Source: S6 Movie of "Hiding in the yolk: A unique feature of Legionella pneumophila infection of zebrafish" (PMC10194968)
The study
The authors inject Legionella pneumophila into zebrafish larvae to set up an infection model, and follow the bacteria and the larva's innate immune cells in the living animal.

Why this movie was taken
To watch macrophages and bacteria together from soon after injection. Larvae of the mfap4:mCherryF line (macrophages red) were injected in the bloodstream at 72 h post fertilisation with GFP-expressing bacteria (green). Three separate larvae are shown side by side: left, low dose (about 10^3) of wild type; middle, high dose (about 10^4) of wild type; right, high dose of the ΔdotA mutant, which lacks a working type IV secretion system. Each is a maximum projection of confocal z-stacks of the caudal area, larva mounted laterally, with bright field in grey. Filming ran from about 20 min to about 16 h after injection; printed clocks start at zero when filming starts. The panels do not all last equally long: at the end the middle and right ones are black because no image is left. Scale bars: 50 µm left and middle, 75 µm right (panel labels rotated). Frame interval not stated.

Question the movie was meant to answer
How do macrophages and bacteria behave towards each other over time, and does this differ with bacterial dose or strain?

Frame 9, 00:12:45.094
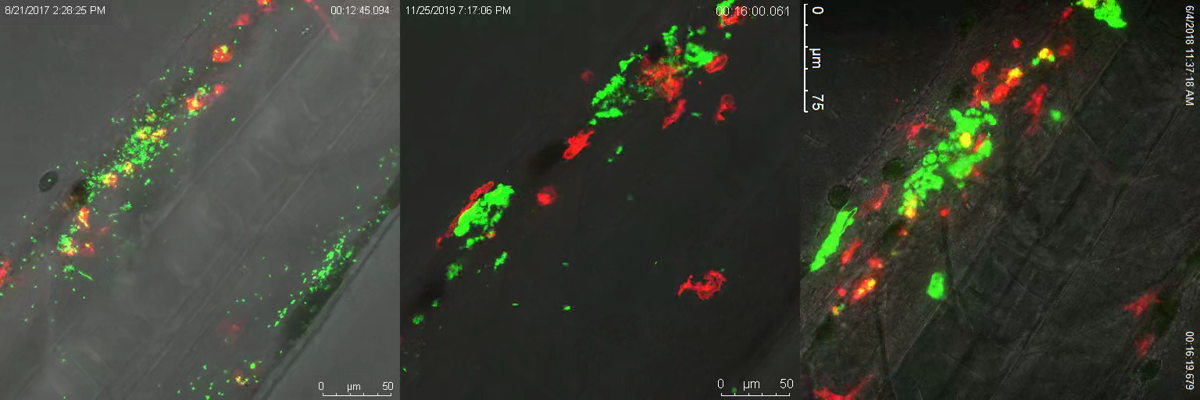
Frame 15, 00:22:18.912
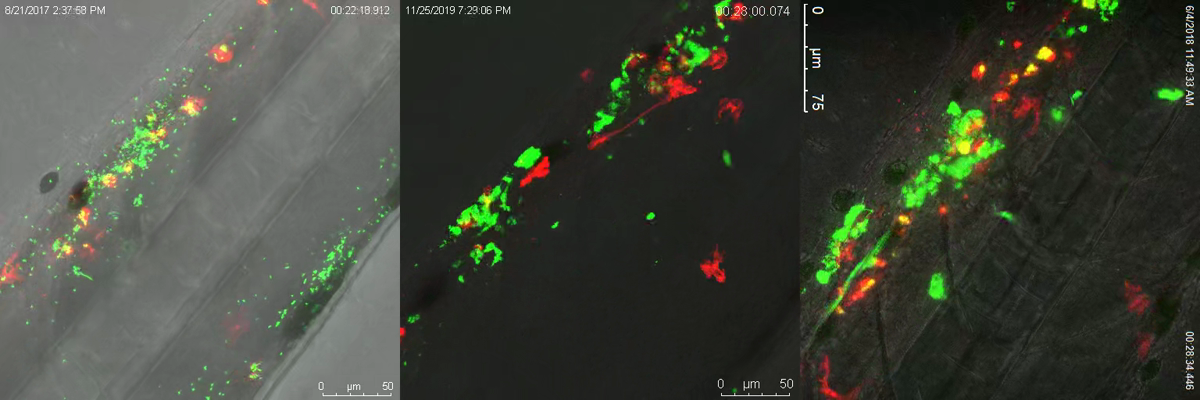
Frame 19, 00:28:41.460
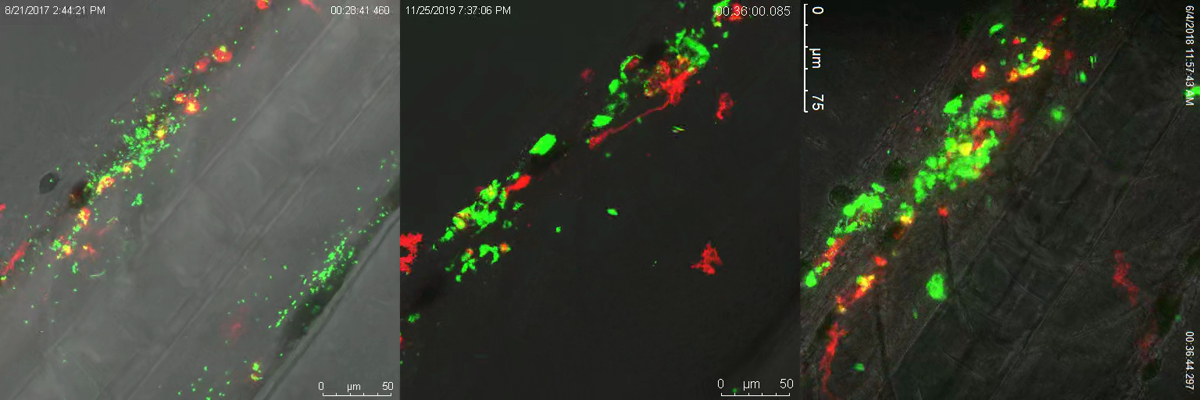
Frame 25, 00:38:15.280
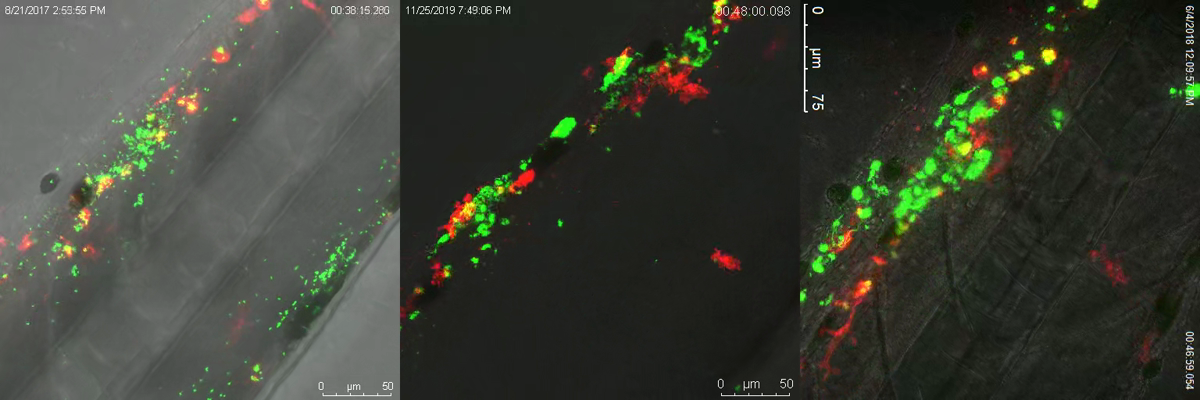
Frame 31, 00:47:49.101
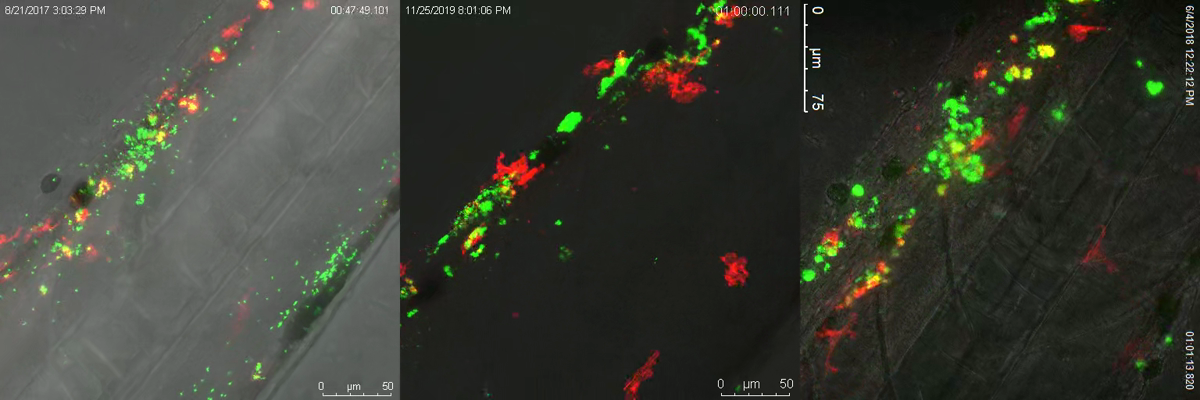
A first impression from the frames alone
Amorphous ΔdotA masses resolve within 1 to 2 h into uniform, rounded, mostly mCherry-negative bodies. Seen: smooth masses loosen into separate GFP bodies about 10 µm across that regroup, line up and sometimes leave the vessel; the wild-type masses fragment irregularly instead. Known: zebrafish neutrophils engulf bacteria on surfaces far better than bacteria suspended in fluid. Inference: the bodies are probably unlabelled phagocytes, likely neutrophils, packed with bacteria. A blood-trapped aggregate may act as a surface that lets neutrophils eat, and Dot/Icm secretion may prevent this.

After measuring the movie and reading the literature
Mutant Legionella clumps break into phagocyte-sized bodies
Clumps of a weakened Legionella mutant in one zebrafish larva break up within about two hours into cell-sized bodies, of which about half to three fifths lack the macrophage marker, and another movie of the paper shows neutrophils taking over such a clump, which the paper already reports.

What was not tested comes first. No larva carries both reporters, no depleted larva is filmed at this resolution, and each panel is one larva. A time-matched comparison weakens the reader's inference.

Seen: in the ΔdotA larva of S6 the smooth green masses come apart between about 15 min and 2.5 h into cell-sized bodies. The largest connected object falls from 3848 to 729 px, partly through loss of green area. Median size is 8.2 µm. The label claim must be narrowed: 251 of 410 detections have low mCherry, 8-9 of 14-15 bodies in single frames, and 21 of 44 tracks against 16 clearly red. That is about half to three fifths, with a real macrophage share. Leaving the vessel cannot be judged.

For neutrophils: in the one S7 ΔdotA larva, whose neutrophils are red, a clump goes from 2% to 82% marker-positive in 2 h 19 min, as rounded red cells move through it and it breaks into red-rimmed bodies. Later, 430 of 533 compact detections are strongly red, with median size 8.4 µm.

Against: at the frames used for S6, only 45 of 120 isolated S7 bodies are strongly red and 73 are low. Compact objects are also no commoner in ΔdotA than in wild type there, 2.7 against 4.1 per frame, although many of the wild-type ones are static; the difference appears only later, 10.5 against 3.4. So bare clumps remain a serious rival. Faded macrophages are less likely: none of 15 tracks that began red ended low, although panel red fell to 0.40 by frame 53 and the tracks are short. I put 'most unlabelled bodies are neutrophils' at 65%.

Cause is untested. Two wild-type clumps in S7 were overlapped by neutrophil signal (up to 76% and 64%) and later were not, while staying whole for hours, and wild-type bacteria do enter neutrophils that then fade. So secretion need not block eating. Human neutrophils take up both strains equally by 60 min. Whether a clump acts as a surface is not addressed.

The paper already states that neutrophils engulf and clear aggregated ΔdotA bacteria and shows it in Fig 5B. Several neutrophils dividing a large clump is known in vitro. What remains is one nuance: many bodies in S6 and Fig 4B lack the macrophage marker, while text and legend credit macrophages. Neutrophil depletion left ΔdotA burden unchanged, so neutrophils are not indispensable.

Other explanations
1. Bare bacterial clumps, free or stuck to cells: about 18%. For: no membrane marker; 73 of 120 isolated S7 ΔdotA bodies at matched times are DsRed-low, and wild-type S7 has many compact DsRed-low objects, 158 of 181. Against: in S6 only 5 of 410 detections are static, sizes are cell-like and red-rimmed bodies match them. 
2. Macrophages that lost, or show too little, mCherry: about 12%. For: panel red falls to 0.40 by frame 53 and 0.33 by frame 77, brightfield sharpness to 0.77. Against: 0 of 15 tracks that start red end low, and 0 of 21 that start low end red; these tracks are short (4-12 sampled frames), and masses were largely green-only from frame 1. 
3. Endothelial or other unlabelled cells: about 5%. Against: round, separate, rearranging bodies. 
4. Display or splice artefact: unlikely; steps are about 2 min per frame and red is plainly visible inside green. 
5. Wild type versus ΔdotA difference due to larva, magnification or clump size: not excluded, one larva per panel; S7 at matched times shows no excess of compact bodies in ΔdotA. 
6. Dot/Icm kills neutrophils after uptake rather than blocking uptake: as likely as the reader's version; S8 shows wild-type bacteria in neutrophils that round up and fade (text).

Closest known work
Nearest: the source itself, PMC10194968 (opened): neutrophils engulf and clear aggregated ΔdotA (S7, Fig 5B). Left as new: only that about half to three fifths of the bodies in S6/Fig 4B are macrophage-marker-low, which the passages read do not mention. 
PMC7568703 (opened): in vitro, single human neutrophils reliably eat only clumps of about 5 µm, and several together take pieces from larger ones; same parcelling, other bacteria, not in vivo. 
PMC8262857 (opened): human neutrophils take up unopsonised wild-type Legionella poorly at 15 min, the secretion mutant well, both equally by 60 min; no clumps, in vitro. 
PMC3764221 (opened): Shigella in zebrafish, engulfed by macrophages and neutrophils; other bacterium. 
Colucci-Guyon et al. 2011 (neutrophils engulf only surface-associated microbes): seen only as a reference title, not found in searches, not opened. PMC4568765 (Legionella effectors and cell migration): listing only.

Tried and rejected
Withdrawn from the first draft: 'roughly complementary reporters' (it compared S6 early with S7 late; at matched frames 73 of 120 S7 bodies are DsRed-low) and 'absent from wild type in 2 of 2' (wild-type S7 has 4.1 compact objects per frame). 
Watershed inside dense masses gives 'bodies' already at frame 1, so only isolated compact objects were used. Rim-red counts were ambiguous (27-55% in frames 1-195). Red-green pixel overlap rises 0.32 to 0.51, which goes against 'mostly negative' but is partly green-only loss and projection. Segment counts inside masses gave 38-48% above red 40 in frames 31-89 except 36% at 89. The S6 wild-type mass box is unusable because the clump moves. In S7, 1 track went from red to low, so marker loss does occur there.

